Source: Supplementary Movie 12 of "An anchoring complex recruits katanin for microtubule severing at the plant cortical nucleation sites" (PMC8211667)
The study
The authors film cortical microtubules in living interphase cells of Arabidopsis thaliana. New (daughter) microtubules often start from γ-tubulin ring complexes (γTuRC) sitting on existing (mother) microtubules. The study tests how the proteins Msd1, Wdr8 and the severing enzyme katanin affect these sites, comparing wild-type and mutant plants.

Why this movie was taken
It is a wild-type example from the part of the study that follows individual γTuRC particles and daughter microtubules over time. The cell is wild type, most likely a cotyledon pavement cell. Magenta is MZT1-GFP, a γTuRC component; green is mCherry-TUB6 (β-tubulin), marking microtubules. Single merged panel, time-lapse confocal microscopy. The printed clock runs from -50 s to 150 s over 101 frames, so about 2 s apart; what event sets 0 s is not stated in the text available. Scale bar probably 2 µm, as in the matching figure. If marks appear, the figure uses open and closed arrowheads for absence and presence of MZT1 particles, and yellow triangles for daughter plus ends.

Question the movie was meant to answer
How do a γTuRC particle on an existing microtubule and any microtubule associated with it behave over time?

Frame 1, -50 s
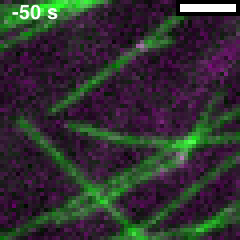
The cortical microtubules of this interphase leaf epidermal cell lie just beneath the plasma membrane and organise themselves without a centrosome. They help guide cellulose synthesis, and so cell shape. From other work, cytoplasmic γTuRCs nucleate most efficiently once docked on the side of an existing microtubule. The ring caps the daughter's minus end while its plus end grows away, either at roughly 40° or parallel to the mother. Msd1-Wdr8 is thought to help anchor the complex, and katanin can sever the daughter at its base and free it. This wild-type cell shows the normal sequence, testing how long a γTuRC stays on its mother and what becomes of the daughter.

At this moment a nucleation site already appears occupied. An MZT1 particle sits on a single, fairly isolated microtubule, and from that spot a short tubulin branch, about 1 µm long if the bar is 2 µm, diverges at a shallow angle of roughly 30°. This is most simply a young daughter still attached to its γTuRC, although one frame cannot exclude a microtubule that merely crosses or ends there. A second MZT1 signal lies beside a dense microtubule junction, where any daughter would be hard to separate from its neighbours. Growth direction cannot yet be read.

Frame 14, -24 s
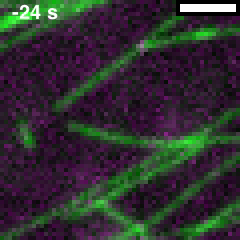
The γTuRC on the isolated mother is holding its daughter's minus end while the free plus end grows. The base stays at the stationary MZT1 particle as the tip advances about 0.8 µm in the first 8 s (roughly 5-6 µm/min). Growth outward from the particle argues against the crossing microtubule I allowed for earlier. The daughter then meets a microtubule growing in from the opposite direction, and stronger tubulin signal suggests antiparallel overlap.

At the dense junction, a steep branch aligned with the second MZT1 signal shrinks away within about 4 s, and that signal then fades. Probably another daughter depolymerised and its γTuRC detached, though crowding leaves this uncertain.

Elsewhere, a microtubule opens a gap at a crossover. One side shrinks away from it at about 25 µm/min while the other persists, as expected after severing, with an unstable new plus end and a stabler minus end. Catastrophe of a microtubule ending there is also possible. The remaining stub then regrows to nearly 1 µm, by rescue or renucleation.

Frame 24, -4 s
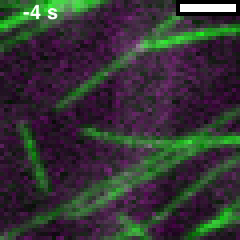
The daughter has become part of a bundle while its γTuRC stays docked. The microtubule growing in from the opposite direction keeps polymerising along it, and the stronger tubulin signal spreads back toward the mother at about 6-7 µm/min, reaching the MZT1 particle by roughly -8 s. The overlap also lengthens away from the mother, as expected if both plus ends keep growing past each other, so antiparallel overlap is well supported. Neither detachment nor severing is visible: MZT1 remains at the branch point to -4 s, probably still capping the daughter, though it is dimmer once the overlap has reached it.

The regrowing stub lengthens from about 1 to 2.6 µm (near 5 µm/min) at one end only. Its other end stays put without a distinct MZT1 particle, so it may be a stable, uncapped minus end.

A nearby free end loses about 0.5 µm, then pauses. At the crossover where the gap opened earlier, the half that had survived now lets go of the bundle between about -24 and -16 s, loses roughly half a micrometre, then holds. If that gap was a severing event, this is the new minus end, which kept its place for some 20 s before giving way.

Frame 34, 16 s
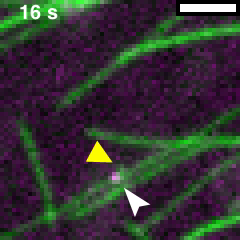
A new γTuRC has docked on the crowded bundle, and this fixes the clock's zero. An MZT1 particle, absent at -4 s, is present at 0 s on the bundle's flank and stays in place through 16 s. Lateral capture from the cytoplasm is the likely route, with the complex then held on the mother lattice, perhaps through Msd1-Wdr8. No distinct daughter is seen at first. The plus-end mark appears only at 16 s, when at most a trace of tubulin projects beside the particle. Docking therefore seems to precede visible growth by roughly 15 s, perhaps while the complex activates or an early, unstable polymer forms.

At the earlier site the γTuRC leaves its mother. Its MZT1, present since the first frame, falls nearly to background by 0 s and no steady particle returns, while the daughter's polymer remains as strong as before inside its bundle. Losing the complex while keeping the microtubule is what release of a daughter would look like. Katanin cutting at the base is the usual route in wild type (PMC10095862), but simple detachment of the complex would look the same here. The incoming microtubule meanwhile grows about 0.9 µm past the branch point along the mother, probably by zippering.

The regrowing stub reaches the bundle by about 6 s, then appears to cross it.

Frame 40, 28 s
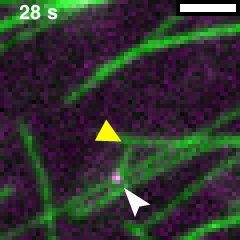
The γTuRC captured at 0 s has activated and now grows a clear daughter. Its MZT1 particle stays at the base while a tubulin branch lengthens from a trace to roughly 1.2 µm, a fairly steady 4 µm/min. The branch leaves the mother bundle at about 40-45°, the angle typical of γTuRC branching in other work, and a moving tip with a fixed base fits a capped, anchored minus end. By 28 s the plus end reaches a microtubule ahead of it; whether it will cross, bundle or shrink back is not yet visible.

That neighbouring microtubule's free end changes little until 26 s, then abruptly withdraws, probably by catastrophe, although the marker hides part of its path.

At the earlier site, the stronger tubulin signal advances another 0.9 µm along the old mother, so the incoming microtubule is still zippering. The mother's free end meanwhile recedes slowly, about 0.4 µm, which would suit minus-end loss. The regrowing stub extends beyond the bundle, supporting a crossing.

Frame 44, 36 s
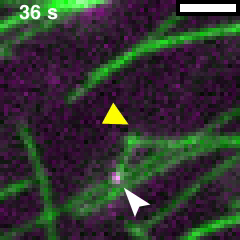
The new daughter meets its neighbour's free end without collapsing, while its γTuRC stays docked. MZT1 remains at the branch base as tubulin extends to about 1.4 µm and strengthens where the tip meets the neighbour, consistent with overlapping lattices. The plus-end mark moves about 0.7 µm onward, near 5 µm/min, but I see tubulin only slightly past the contact, so continued growth is plausible rather than clear. The daughter keeps its angle, without yet turning along the neighbour, which favours crossing over bundling. The neighbour's end now stands at this contact; its rapid withdrawal has stopped, perhaps through rescue or stabilisation.

At the left, another microtubule grows steadily toward the former stub, now a long microtubule, gaining about 0.7 µm (5 µm/min) and not yet touching it. At the earlier nucleation site, the old mother's free end has largely stopped receding, and the stronger tubulin signal creeps only about 0.2 µm farther, so zippering has probably slowed.

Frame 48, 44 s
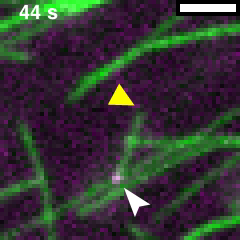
The daughter has crossed its neighbour and keeps growing, which settles the outcome left open at 36 s. Its tubulin now extends about 0.9 µm past the contact, still straight, at roughly 5-6 µm/min. The contact therefore neither triggered catastrophe nor turned the plus end; in other cortical arrays, large-angle encounters end either in crossing or in catastrophe (PMC4715342). The part beyond the contact is dimmer, consistent with a single polymer. MZT1 stays at the base 44 s after docking, so the γTuRC probably still anchors and caps the minus end; no gap indicates severing. The neighbour's end holds at the new crossing, perhaps stabilised there.

The microtubule approaching the former stub reaches it by about 40 s, with no tubulin visible beyond it by 44 s; it may have paused or joined it. Another free end grows about 0.8 µm from the dense bundle on the far side of the old mother.

At the earlier site, the mother's free end is stationary while stronger tubulin signal creeps about 0.3 µm toward it, so slow zippering continues.

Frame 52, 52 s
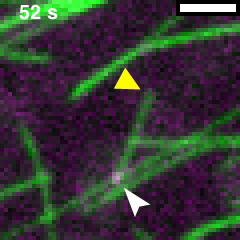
The daughter's plus end is still polymerising freely, lengthening by about 0.9 µm in 8 s (about 6 µm/min) to roughly 3.3 µm, with no pause or turn since crossing its neighbour. MZT1 holds its position at the base 52 s after docking and the daughter stays continuous with it, so the minus end is probably still capped and anchored. The particle looks dimmer from 50 s, but this could be flicker and does not show detachment.

The earlier daughter now behaves like a released microtubule. The doubled tubulin signal next to its branch point has weakened over about the first 0.5 µm, while the overlap farther out stays strong. Its minus end, without MZT1 since about 0 s, is therefore probably shortening slowly away from the mother, leaving the incoming microtubule alone at the junction. On the other side, that incoming microtubule's zippering front advances about 0.5 µm and nearly reaches the mother's free end.

On the far side of the bundle, a thin single microtubule collapses from its free end, losing about 2 µm or more between 44 and 48 s. That speed suits plus-end catastrophe. By contrast, the end growing from the dense bundle gains another 0.7 µm (about 5 µm/min). Tubulin strengthens where a microtubule has met the former stub, suggesting overlap there.

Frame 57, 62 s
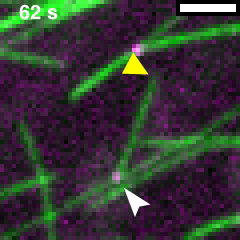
A γTuRC has appeared back at the earlier nucleation site, apparently by fresh capture. A distinct MZT1 particle emerges on the old mother at 58 s and stays put through 62 s, only about 0.2 µm from where the first complex sat, toward the mother's free end. MZT1 there had been weak or absent for almost a minute, so a new arrival is more likely than re-emergence of the original complex. The junction itself, with its crossing lattices, may favour capture, but one event cannot show that. No new daughter is visible, as expected if activation lags docking, although a parallel daughter would be hidden in the bundle.

The tracked daughter reaches roughly 3.8 µm, but its plus end has slowed to about 3 µm/min, within the normal variability of plus-end growth. MZT1 at its base brightens again by 54-58 s, so the earlier dimming was probably flicker, and the γTuRC remains in place after 62 s without visible severing. The neighbour's end, stable at the crossing until now, draws back about 0.4 µm by 62 s, so any stabilisation there was temporary.

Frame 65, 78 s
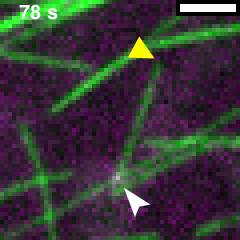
The daughter's plus end grows more slowly still while its γTuRC stays docked: tubulin gains about 0.5 µm in 16 s (roughly 2 µm/min, a third of its earlier pace), with no catastrophe, and at about 4.4 µm its tip now approaches the old mother. MZT1 persists at the base at 78 s, dimmer since about 72 s but in place, with no gap suggesting severing.

The γTuRC recaptured at the earlier site is lost. MZT1 is still bright at 66 s and near background at 68 s, before the plus-end mark covers the spot. No branch appeared, so this looks like an abortive docking lasting about 10 s; captured complexes probably often leave without nucleating.

The zippering microtubule has apparently overtaken the old mother's end: after about 66 s that end advances 0.8 µm (near 4-5 µm/min), best explained by the incoming plus end growing past it. The microtubule I thought might have joined the former stub now crosses it, extending about 1 µm beyond.

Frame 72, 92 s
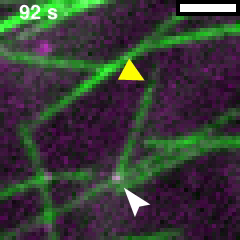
The daughter's plus end reaches the old mother, stalls there and then switches to shrinkage, while its γTuRC stays docked. Tubulin bridges the last gap to the mother by about 80-84 s, at a length near 4.7 µm, and stays in contact without crossing or turning until 88 s. The tip then withdraws about 0.9 µm by 92 s (roughly 14 µm/min). This fits a catastrophe triggered by the encounter, probably as the blocked end loses its stabilising GTP-tubulin cap; in Arabidopsis leaf epidermis most catastrophes follow such encounters and are often preceded by a pause (PMC4715342). The end had already slowed before contact, so a spontaneous catastrophe remains possible. MZT1 remains at the base without a gap, so neither minus-end release nor severing explains the shortening.

A second, weaker MZT1 particle sits on the daughter itself, about 1 µm from its base, at 82-84 s only. A similar spot lies on the nearby bundle at 86-88 s, perhaps the same complex binding briefly. MZT1 also appears at the former stub's upper crossover at 90-92 s, without a recognisable daughter.

The zippering microtubule advances about 1 µm (4 µm/min), nearly reaching the former stub's free end. The microtubule growing from the dense bundle meets the old mother by about 82-86 s; tubulin then strengthens at the contact, suggesting overlap, though bundling and crossing remain unresolved.

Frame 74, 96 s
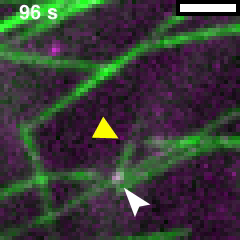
The daughter is in full catastrophe while its γTuRC stays docked. Its plus end loses about 2.2 µm in 4 s, leaving roughly 1.3 µm; at about 33 µm/min this is much faster than the initial withdrawal. Loss proceeds from the tip toward the base, as expected when protofilaments peel apart after losing a GTP-tubulin cap. The end has retreated to about where it crossed its neighbour without rescue. MZT1 remains at the base, still joined to the remaining polymer, so I see no sign of severing or minus-end release.

The microtubule that crossed the former stub keeps growing and its tip is now only about 0.6 µm from the daughter's base, so the docked γTuRC is about to be met from the side.

The former stub probably undergoes catastrophe too: its end beyond the tracked mother bundle disappears between 94 and 96 s, after about two minutes of growth. Between the dense bundle and the old mother, another MZT1 particle shifts about 0.4 µm without a clear track beneath it, perhaps drifting undocked. The MZT1 signal at the former stub's crossover is gone by 94 s, so any docking I suggested there was brief.

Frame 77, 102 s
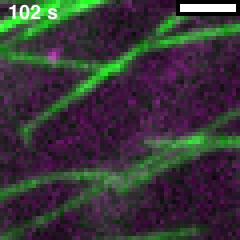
The daughter depolymerises all the way to its base, and its γTuRC then leaves the mother. A faint remnant of about 1 µm is still attached at 98 s, and none projects by 100 s, so the catastrophe ran to completion without rescue. MZT1 still marks the site at 100 s, weaker, and is no longer distinct at 102 s, so the complex outlasted its daughter by only a frame or so, after about 100 s on the mother. This order points to release of an empty complex, not katanin severing, which would have freed an intact daughter. Losing the polymer probably weakens the anchorage. A second explanation is hard to exclude: the plus end of the microtubule growing in from the former stub reaches the bundle within about 0.4 µm of the base at 100 s and merges there by 102-104 s, so collision could have helped dislodge the complex. MZT1 dimmed and recovered here before, so later frames must confirm the loss.

The former stub's catastrophe is now clear: it loses about 2.6 µm in 6 s (near 26 µm/min), passing through its upper crossover without rescue and leaving a short remnant beside the old mother's bundle.

The drifting MZT1 particle moves onto a microtubule by about 100 s, possibly the start of docking.

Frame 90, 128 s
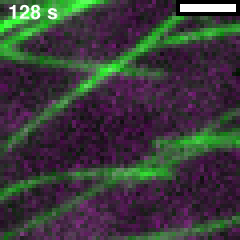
The tracked site stays empty, which confirms the outcome at 102 s: no steady MZT1 particle returns at the old base and no branch regrows through 128 s. The mother bundle persists, so losing the daughter and its γTuRC leaves it intact. The microtubule that arrived at the base as MZT1 vanished now runs on along the bundle, adding about 1.6 µm past the old site by 128 s (4-5 µm/min) and strengthening the bundle there.

The drifting MZT1 particle associates with a microtubule but is never firmly anchored. It shifts about 0.7 µm along the microtubule by 110 s, partly back by 114 s, then lies just off it at 116-120 s and is gone by 122 s without a visible daughter. This fits weak binding and lattice diffusion rather than directed transport, unlike the tracked γTuRC's roughly 100 s of fixed docking.

The microtubule from the dense bundle has crossed the old mother. It emerges on the far side by about 104 s, an average pace of about 3 µm/min through the crossing and little different from its approach, so no long stall is needed; it gains another 1.1 µm by 128 s. The zippering microtubule pauses until about 114 s, then resumes growth at 4-5 µm/min. The former stub's remnant vanishes by 106 s, probably completing its catastrophe.

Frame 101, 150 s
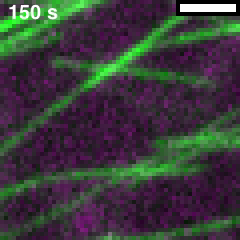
The microtubule that crossed the old mother has now separated from the dense bundle, and its two ends behave independently. Its leading plus end gains about 1.7 µm by 150 s (4-5 µm/min), while the trailing end becomes clearly free by about 142-146 s and recedes roughly 1 µm by 150 s. This resembles treadmilling, although the rear loss, near 9 µm/min, is fast for a plant minus end, and the polymer is shortening overall at the end. Another microtubule grows out of the bundle across its base from about 136 s (5 µm/min), just before the gap opens. Katanin severing at this new crossover is therefore plausible, but release from an unseen minus-end anchor would look similar.

The earlier daughter gives a gentler comparison. The doubled tubulin signal now begins about 1.5 µm out from its branch point, so the minus end left without a γTuRC at about 0 s has probably receded at only some 0.6 µm/min. This supports release of that daughter as a lasting microtubule.

Along the tracked bundle, the microtubule that arrived at the old base extends about 1 µm more (3 µm/min). MZT1 brightens on the bundle at 144-148 s and is gone by 150 s, too briefly to call docking. No daughter regrows at the tracked site, so the two sites show two endings: collapse of the daughter followed by γTuRC loss, and γTuRC loss with the daughter surviving.

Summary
Cortical microtubules in this wild-type epidermal cell form without a centrosome. In general, a γTuRC binds the side of a mother microtubule, caps a daughter's minus end and lets its plus end grow. Here, an MZT1 particle docked on a bundle at about 0 s, and a daughter was first detectable near 16 s. It branched at about 40°, reached roughly 1.2 µm by 28 s, crossed a neighbour by 44 s and measured about 3.3 µm at 52 s (if the bar is 2 µm). Growth slowed to about 2 µm/min after 62 s; at about 4.7 µm the tip met the old mother by 80-84 s and stalled. After 88 s it shrank, and by 100 s the daughter was gone. MZT1 stayed at the base to 100 s, was no longer distinct at 102 s and did not return. The mother bundle persisted. An earlier site, already occupied at -50 s, shows another fate: its MZT1 was lost at about 0 s while the daughter survived in a bundle with an incoming, probably antiparallel microtubule. Around these sites, other microtubules grew, crossed, zippered and collapsed.

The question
The movie shows two ways a nucleation site can end. The tracked complex docked, waited roughly 15 s before visible growth, then stayed at the base for about 100 s (28, 52 and 96 s frames) while its daughter grew, stalled and shrank. The daughter depolymerised from its plus end, and MZT1 disappeared within about 2 s of the last visible polymer (98-102 s; absence still evident at 150 s). No intact daughter was released, so katanin severing is unlikely here. An incoming microtubule reached the base at the same moment, so loss of polymer and collision cannot be separated as causes. At the earlier site the order was reversed: the γTuRC, docked for at least 48 s, left first, and the daughter's minus end then appeared to recede slowly from the branch, by about 1.5 µm at 150 s. That suits release, usually by katanin in wild type (PMC10095862), but no cut is resolved and the bundle makes this inference moderate. Capping and anchoring are inferred from the fixed bases, and a single wild-type example cannot show which proteins anchor the complex.

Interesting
First, MZT1 appeared briefly without a new visible daughter at 58-66 s (within about 0.2 µm of the vacated site), at 82-84 s on the daughter itself, around 90 s and at 144-148 s, and another particle shifted along a microtubule, left it and was gone by 122 s. This could reflect weak binding that precedes firm anchoring. Confidence is low to moderate, since noise, focus and hidden parallel daughters interfere. Faster TIRF tracking of many particles, in wild type and in *msd1* and *wdr8* mutants, would test it.

Second, the daughter slowed, touched the old mother and stalled for several seconds before catastrophe. In Arabidopsis leaf epidermis most catastrophes follow encounters, often after a pause (PMC4715342), so the contact is a plausible trigger; the earlier slowing leaves gradual loss of the GTP-tubulin cap possible. An EB1 reporter and comparison of isolated with obstructed ends would help.

Third, the microtubule emerging from the dense bundle separated soon after another grew across its base (136-146 s), then shortened behind at nearly 9 µm/min while growing ahead, whereas the earlier daughter's minus end receded at only about 0.6 µm/min. Crossover severing is plausible, with low confidence. Labelled katanin and the katanin mutant would distinguish it from minus-end release.

